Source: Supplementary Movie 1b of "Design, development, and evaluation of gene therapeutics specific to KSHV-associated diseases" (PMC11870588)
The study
The authors build an AAV8 vector carrying two KSHV terminal repeats and a viral lytic promoter (TR2-OriP) that drives an engineered thymidine kinase (TK), an enzyme that phosphorylates the prodrug ganciclovir (GCV). They test it in cultured cells with and without KSHV, and in mice.

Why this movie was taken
It is one of four time-lapses of KSHV-infected iSLK cells (human, adherent) transduced with the vector and then given (a) mock, (b) GCV 5 µM, (c) GCV plus OTX015 or (d) GCV plus SAHA; this one is most likely (b). Single panel, Incucyte transmitted-light image with green fluorescence overlaid. The movie caption does not define green; elsewhere in the paper green (EGFP) marks KSHV-infected cells. One image every 3 h; printed clock 0 h to 3 d 18 h. Scale bar 400 µm; field 0.93 x 0.69 mm.

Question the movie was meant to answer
How do the number, shape and green signal of the cells change over about four days of this treatment?

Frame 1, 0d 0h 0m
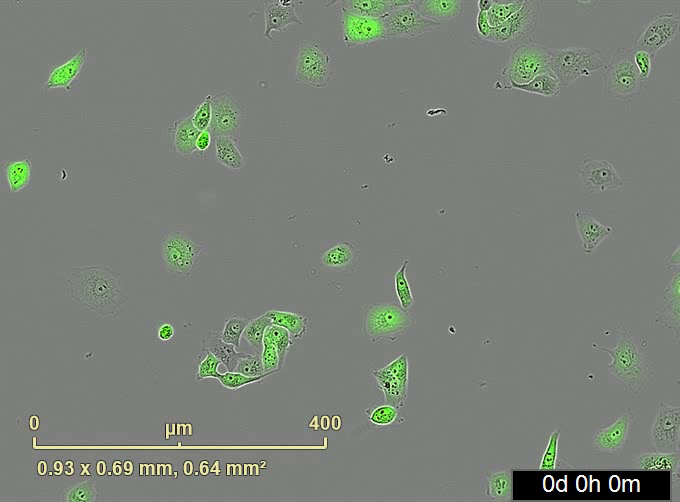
These are iSLK cells, an adherent human epithelial line that carries KSHV as a latent nuclear episome. In infected cells the viral protein LANA binds the terminal repeats and tethers the episome to chromatin. The AAV8 vector carries two of those repeats, so LANA should probably also act on it and favour TK expression where the virus is present. TK adds the first phosphate to ganciclovir and cellular kinases add the rest; the triphosphate then enters new DNA and disrupts replication. Killing should therefore lag, reaching cells as they pass through S phase, and in other TK systems toxic nucleotides also spread to neighbours through gap junctions. If this is the ganciclovir condition, the movie tests that chain; TK itself is not visible.

At time zero the culture looks largely healthy and has ample room to grow. Most cells are flat and attached, with distinct nucleoli and thin spread margins, either alone or in small epithelial islands. EGFP, presumably reporting KSHV infection, varies widely even within one island, which suggests differences in reporter expression or viral genome load; dim cells need not be uninfected. A few compact, bright cells could be dividing, loosely attached or dying, and their thickness alone would concentrate the signal.

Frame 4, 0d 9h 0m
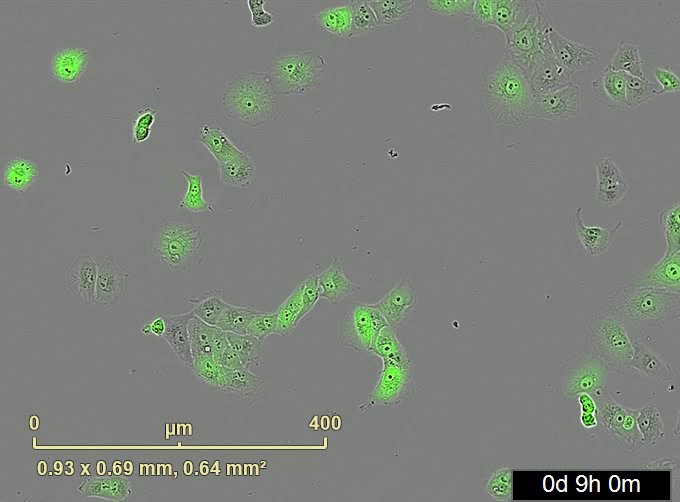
Over the first nine hours the cells keep dividing and moving, and none clearly dies. The flat, dim solitary cell shows this best: by 6 h it has become two retracted, mirror-image cells, and by 9 h both have re-spread side by side. Two compact, two-lobed pairs at 9 h are probably also finishing cytokinesis. Cells near mitosis at time zero would already have copied their DNA and so escaped ganciclovir. In other TK systems, even cells that replicate with the drug often divide once and fail in the next cycle, so division now does not argue against TK activity.

The large island spreads, closes its internal gap and extends a chain of cells that meets a former solitary neighbour, as adhesive, motile epithelial cells do. EGFP persists, without a clear overall trend. The small round cell stays compact for at least 6 h, too long for ordinary mitosis, then contacts the island's edge; it was probably poorly attached or stressed.

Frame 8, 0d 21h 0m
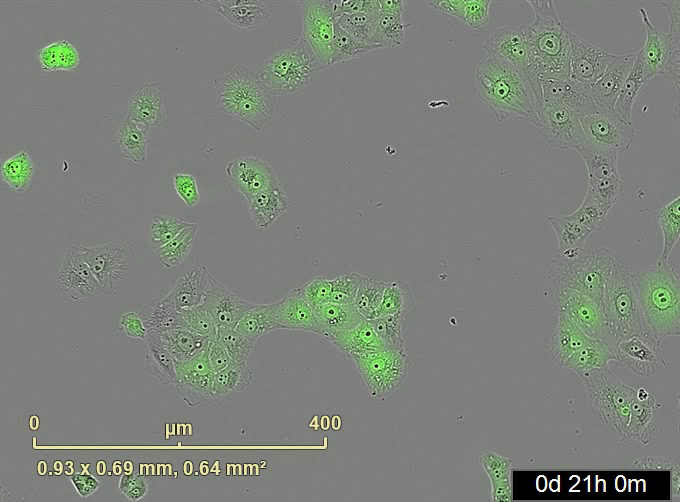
The culture is still proliferating, with no clear death by 21 h. Both compact pairs seen at 9 h re-spread as flat daughters, confirming cytokinesis. New divisions follow: the EGFP-positive, spread cell above the large island rounds up and blebs at 12 h, then is two re-attached daughters by 15 h; a dim cell near the right-hand sheet is two-lobed at 15 h and re-spread by 18 h; and a bright solitary cell rounds at 18 h and is two-lobed by 21 h. If G2 lasts its usual few hours, these later dividers probably replicated DNA after time zero, so ganciclovir, if present and activated in them, has not blocked this cycle.

Migrating cells join the two central islands into a continuous sheet by 15 h, probably through cadherin contacts, which could also provide routes for toxic nucleotides. Some of the brightest cells there look dimmer as they flatten, so thinning may explain this better than EGFP loss. The small round cell I judged stressed has flattened, so poor attachment fits better. One small bright cell has lost its protrusions without dividing, an ambiguous sign.

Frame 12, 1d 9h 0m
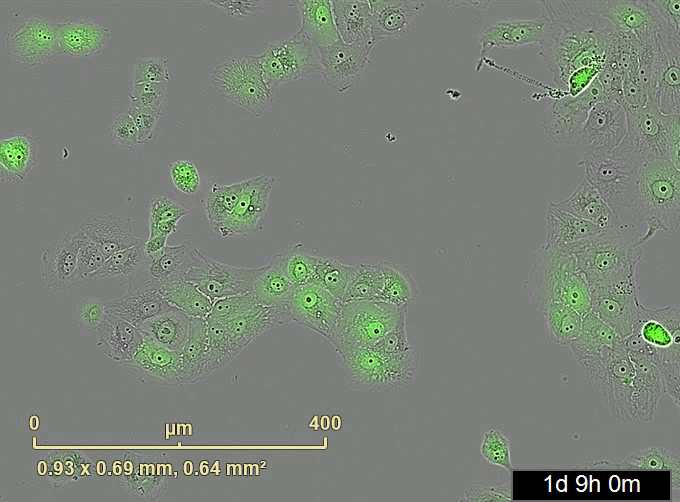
The culture is still growing, and some cells now complete a second division within the movie. Two dim pairs, born by 6 h beside the island and by 9 h above it, become groups of apparently four, their members retracting in turn and re-spreading about 18-24 h after birth. These cells replicated DNA entirely within the movie and still divided, arguing against effective TK-ganciclovir action in them. The bright cell that was two-lobed at 21 h also separates into spread daughters.

Two formerly broad, EGFP-bright cells at the right now contract sharply. One rounds by 1 d 6 h and by 9 h is elongated over its neighbours beside a beaded strand, possibly residue from its retraction, with no daughters visible; a prolonged or failing mitosis, detachment and early death are all possible. The other has misshapen nucleoli at 6 h, as at the start of mitosis, and rounds by 9 h, so mitosis is more likely there. Their EGFP is probably concentrated by contraction.

Several island cells have large nuclei and broad bodies, perhaps from S/G2 delay under replication stress, though flattening could contribute.

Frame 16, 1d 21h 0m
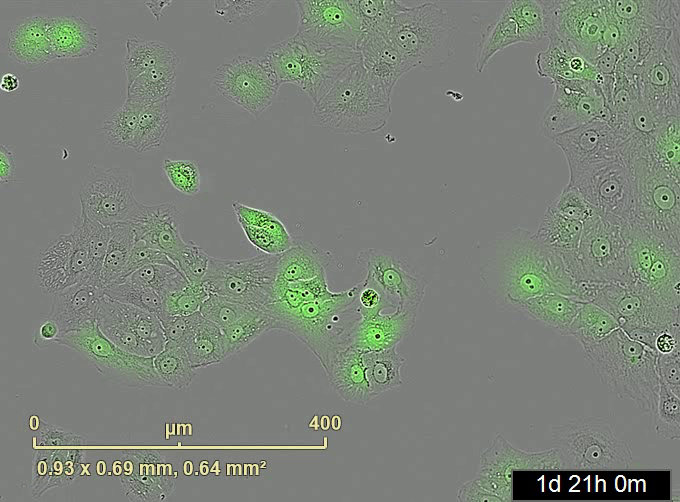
The system is moving from clear net growth to a mixture of late division, abnormal mitosis and scattered death. The right-hand cell that I thought might be in mitosis is still compact at 1 d 12 h, shedding a beaded strand and granular debris. By 15 h an EGFP-bright cell spreads beside a granular ball, and by 18 h two abutting nuclei lie in one EGFP-bright body with no visible border between them. About three quarters of its EGFP remains, so it probably split its nucleus without completing cytokinesis, rather than died. The first contracted cell likewise appears to flatten back into the sheet as an irregular EGFP-positive cell carrying a dark granular body.

Clearer deaths are few. One dim cell at the lower right becomes a granular ball by 18 h, and by 21 h another sits where the right half of the island has opened up, probably a bridging cell that detached. The bright pair above the island draws into one spindle-shaped mass over about 12 h, too slow for mitosis and more like stress or failing adhesion. Dimmer cells mostly stay attached and spread broadly. Failed mitosis and death after a lag fit replication damage from TK-ganciclovir, but lytic reactivation or general stress could look similar.

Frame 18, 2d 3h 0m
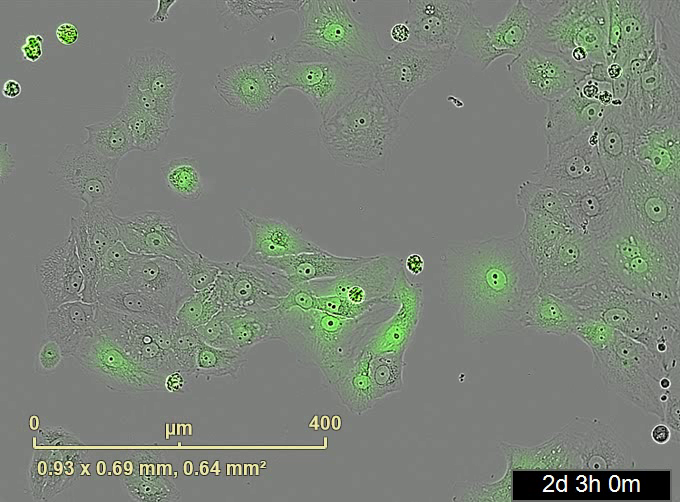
Death is now outpacing division: several attached cells collapse within single 3 h steps, and I see no clear mitosis. The EGFP-bright pair at the upper left shows it best. One cell blebs by 2 d 0 h; by 3 h its partner has also become a detached granular ball. They are the sisters born from the bright solitary cell at about 21 h, so both die some 27-30 h after the same division; a shared cycle position or inherited damage could explain the near-synchrony. Blebbing with EGFP retained suggests apoptosis, with membranes not yet ruptured.

At the island's right end, a spread cell is replaced by a second granular body, and surviving neighbours extend into its place. New remnants by the island's lower edge and in the right-hand sheet show that moderately dim cells die too, through their own infection, perhaps bystander transfer, or general toxicity.

Survivors are broad with large nuclei, compatible with replication-stress arrest. The binucleate cell in the right-hand sheet stays spread and has not split. The spindle-shaped mass re-spreads against the island, so its contraction was reversible, not failing adhesion as I suggested.

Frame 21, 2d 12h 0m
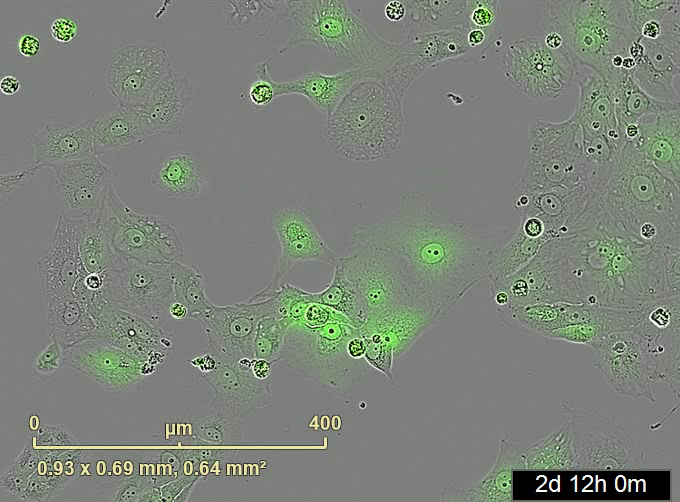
Death continues as a staggered wave across the culture, with no clear mitosis to replace the losses. The steps are abrupt: an EGFP-bright cell at the island's lower edge and another in the upper cluster are both spread at 2 d 9 h, then granular balls by 12 h, while their neighbours stay attached. Such asynchrony fits damage accumulated according to each cell's cycle and nucleotide load, followed by rapid apoptosis-like collapse. The dead pair at the upper left still holds EGFP after 9 h, so full membrane rupture is slow.

The dim left half of the island also thins and splits as remnants appear, so killing does not track EGFP strictly; bystander transfer or general toxicity remains possible.

Survivors still crawl: the broad, EGFP-bright solitary cell moves over and joins the island, so motility outlasts division. In the island's centre, a granular body now appears flattened within living neighbours' outlines, perhaps engulfed, though it could simply lie on top.

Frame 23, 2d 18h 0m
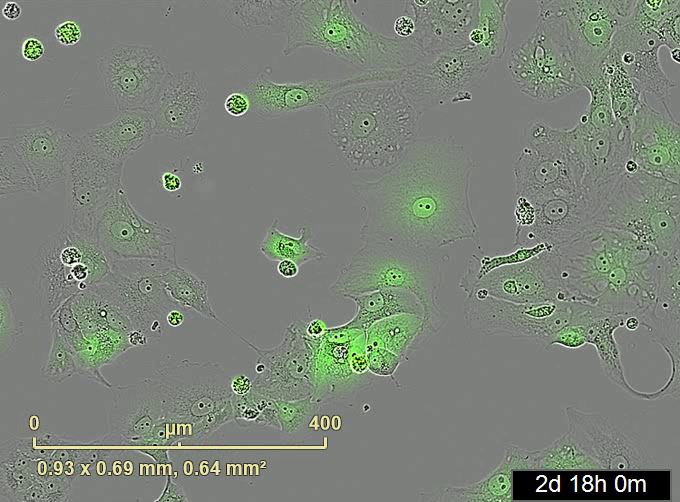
Death continues asynchronously, and shrinking attachments are now breaking the tissue into smaller groups. The small, round EGFP-positive solitary cell stays attached through 2 d 15 h, then becomes a granular ball beside fragments by 18 h, another probable apoptosis-like collapse. Not all decline is so abrupt. The EGFP-positive cell above the island loses its links, trails a long retraction fibre at 15 h and is small and angular by 18 h, beside a granular body whose origin I cannot tell. In the right-hand sheet, one cell draws into a narrow strip and another into a thin arched tail, as actomyosin tension would do while adhesions fail; the former mass above the island recovered from contraction, so these could too.

In the island's centre, the granular body becomes crumpled but stays within one EGFP-bright cell's outline, which strengthens the case for engulfment. The dead upper-left pair still holds EGFP after about 15 h. I see no clear mitosis, while many dim cells remain broad and attached, consistent with arrest or weaker drug activation.

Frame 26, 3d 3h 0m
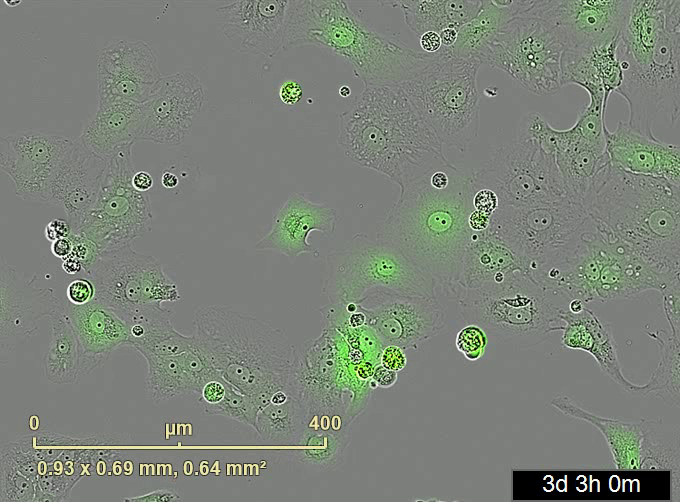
Death continues cell by cell, but some stressed survivors recover. In the right-hand sheet, the cell drawn into a narrow strip becomes a granular EGFP-positive ball by 2 d 21 h. The elongated cell near the top is still spread then, but by 3 d 0 h is gone, a bright ball nearby. At the island's right end, two adjoining cells retract and end as granular balls, one EGFP-bright and one dim, leaving their neighbour attached.

By contrast, the small, angular cell above the island re-spreads, so I was wrong to count it as declining: contraction alone does not commit a cell to death. Its adjacent body and another corpse lose most EGFP by 2 d 21 h, probably late membrane rupture after apoptosis-like collapse. A bright, two-lobed body in open space probably drifted in.

I see no convincing mitosis, yet broad survivors still crawl and restore some contacts, so their actin and adhesion machinery works. That fits damage lethal to some cells and growth arrest in others, though drug specificity remains unproven.

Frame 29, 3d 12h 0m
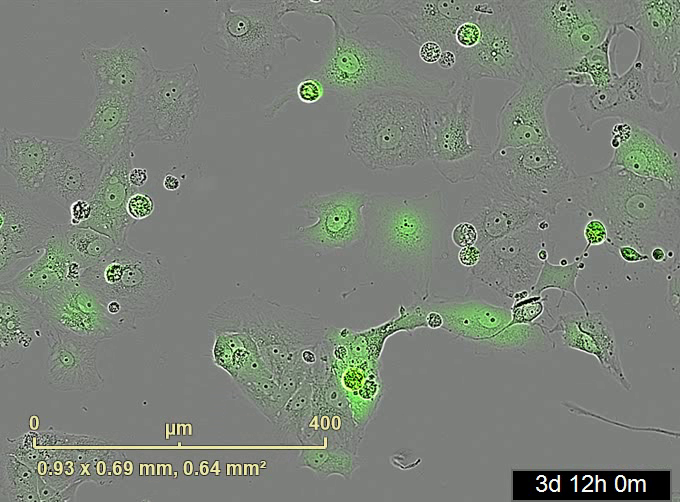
Death continues, but motile survivors are now also rearranging what remains. In the right-hand sheet, the binucleate, EGFP-positive cell that arose from the abnormal mitosis at about 1 d 15 h has become heavily vacuolated; it is still spread at 3 d 9 h and by 12 h has been replaced by a bright ball, retraction fibres and fragments. It thus survived nearly two days without separating its nuclei into two cells, then collapsed within 3 h, as delayed death after mitotic failure would look. A neighbour condenses into a granular spindle by 6 h and is gone by 9 h, so it probably detached.

Against this, a broad EGFP-bright cell crawls roughly 110 µm in about 3 h, and two others end up side by side above the island. Bright EGFP therefore does not predict prompt death; TK level or cell-cycle history may differ. The migrating cell stays linked to the island through a dim cell drawn into an arched cord, as tension on few remaining adhesions would do. The island also loses its link to the left cluster.

The cell that seemed to have engulfed a corpse contracts but stays attached at 12 h, with a bright granular ball over or within it. The two-lobed body leaves open space by 6 h, supporting drift; loose corpses are a poor death count. I see no clear mitosis.

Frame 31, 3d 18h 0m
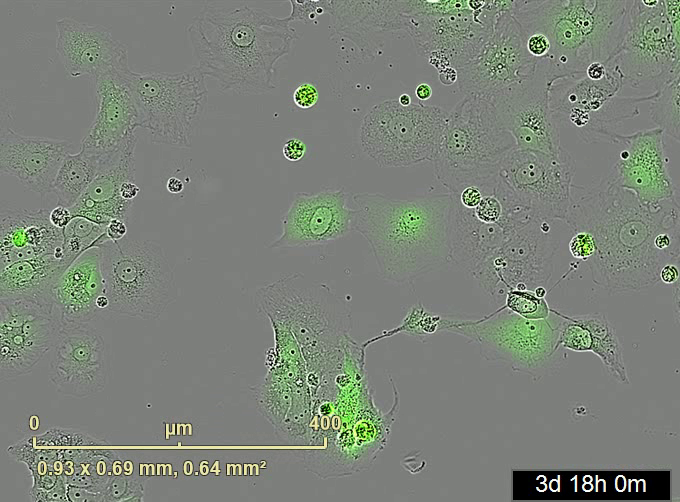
By the last frame death still outpaces growth, and I see no clear mitosis. The broad EGFP-bright cell near the top is attached with a long tail at 3 d 15 h. By 18 h it is gone, with EGFP-positive balls and smaller bodies nearby, so it probably collapsed, though some could have drifted in. The dim cell below the island became a granular ball by 15 h, and an EGFP-positive cell at the upper right, already a granular spindle at 15 h, is gone by 18 h with a bright ball beside its place.

The corpse-bearing island cell re-spreads with bodies still within its outline, favouring engulfment. The two EGFP-bright cells above the island also remain spread, while the arched cell thins into a taut tether. Several survivors now have nuclei about 30-40 µm long, against roughly 20-25 µm early on.

Early division, failed mitosis, lagging death and broad, non-dividing survivors fit TK-ganciclovir damage. In the companion movie that is probably the vector-transduced mock culture, cells have grown into a crowded, confluent sheet by this time, so drug treatment probably causes the loss here. Virus specificity would need uninfected controls.

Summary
KSHV-infected iSLK cells keep the viral episome through LANA. The vector's terminal repeats probably let LANA favour TK expression, and TK would convert ganciclovir into a nucleotide that damages replicating DNA. None of these steps is visible here; the movie shows only cell fate.

From 0 to about 1 d 9 h the cells divide, spread and join islands into sheets; two pairs born within the movie divide again after 18-24 h. Two broad, EGFP-bright cells at the right then round up and, by 1 d 18 h, appear to re-spread, one as a binucleate cell, suggesting failed mitosis. From about 2 d 0 h, attached cells bleb or collapse into granular balls one by one, often within 3 h, and I see no clear mitosis afterwards. The binucleate cell collapses by 3 d 12 h. Survivors become broad with large nuclei, still crawl, and sometimes recover from contraction. By 3 d 18 h the sheets are broken into smaller groups among corpses. Lagging, asynchronous death plus arrest fits TK-ganciclovir damage, but general toxicity or lytic stress could look similar.

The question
The movie answers the descriptive question fairly clearly, and the therapeutic one partly. Cells cover about 22% of the field at 0 h and 62% by 2 d 6 h, then coverage stalls while deaths accumulate and survivors spread. The companion movie that is probably mock-treated goes from about 34% to full confluence by 3 d 0 h and still shows mitosis at 2 d 18 h, so treatment probably stops growth here; the two probable combination movies end emptier, near 30% and 15%. Panel identities are inferred and starting densities differ. Shape shifts from compact islands (0 h) to flat sheets (1 d 9 h), then to enlarged survivors, taut tethers and rounded corpses (3 d 3 h, 3 d 18 h). Whole-field EGFP roughly doubles by 2 d 6 h as cells multiply and spread, then falls slightly, while its mean over the covered area drops about 40%, probably partly by thinning. Some corpses keep most EGFP for 18 h or more; others lose most within 3 h. An uninfected culture and ganciclovir without vector are still needed, because KSHV's own ORF36 kinase, a lytic gene, can sensitise infected cells to ganciclovir (PMC3561293).

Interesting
An EGFP-bright cell rounds at 1 d 9 h, becomes binucleate by 1 d 18 h, grows vacuoles and dies nearly two days later. This suggests that damage passes through a failed mitosis before killing. I am fairly confident of the two nuclei, less so of the lineage across 3 h gaps. A histone and membrane reporter imaged every few minutes would test it, with γH2AX staining.

Some survivors enlarge after division stops, with nuclei of about 30-40 µm against 20-25 µm early. This could mean S/G2 arrest, polyploidy or senescence; flattening contributes. FUCCI, EdU, DNA content and senescence markers would separate these, against mock.

An EGFP-bright island cell appears to hold corpses within its outline from about 2 d 12 h to the end, suggesting epithelial efferocytosis, which might pass on viral DNA or toxic nucleotides. I am moderately confident, as overlap is possible. Confocal sections with pHrodo-labelled corpses would test it.

EGFP brightness predicts fate poorly: dim cells die while some bright cells crawl and survive to 3 d 18 h. TK level, cycle history or bystander transfer could explain this. Single-cell tracking followed by TK and LANA staining, with gap-junction blockade and uninfected co-cultures, would discriminate.

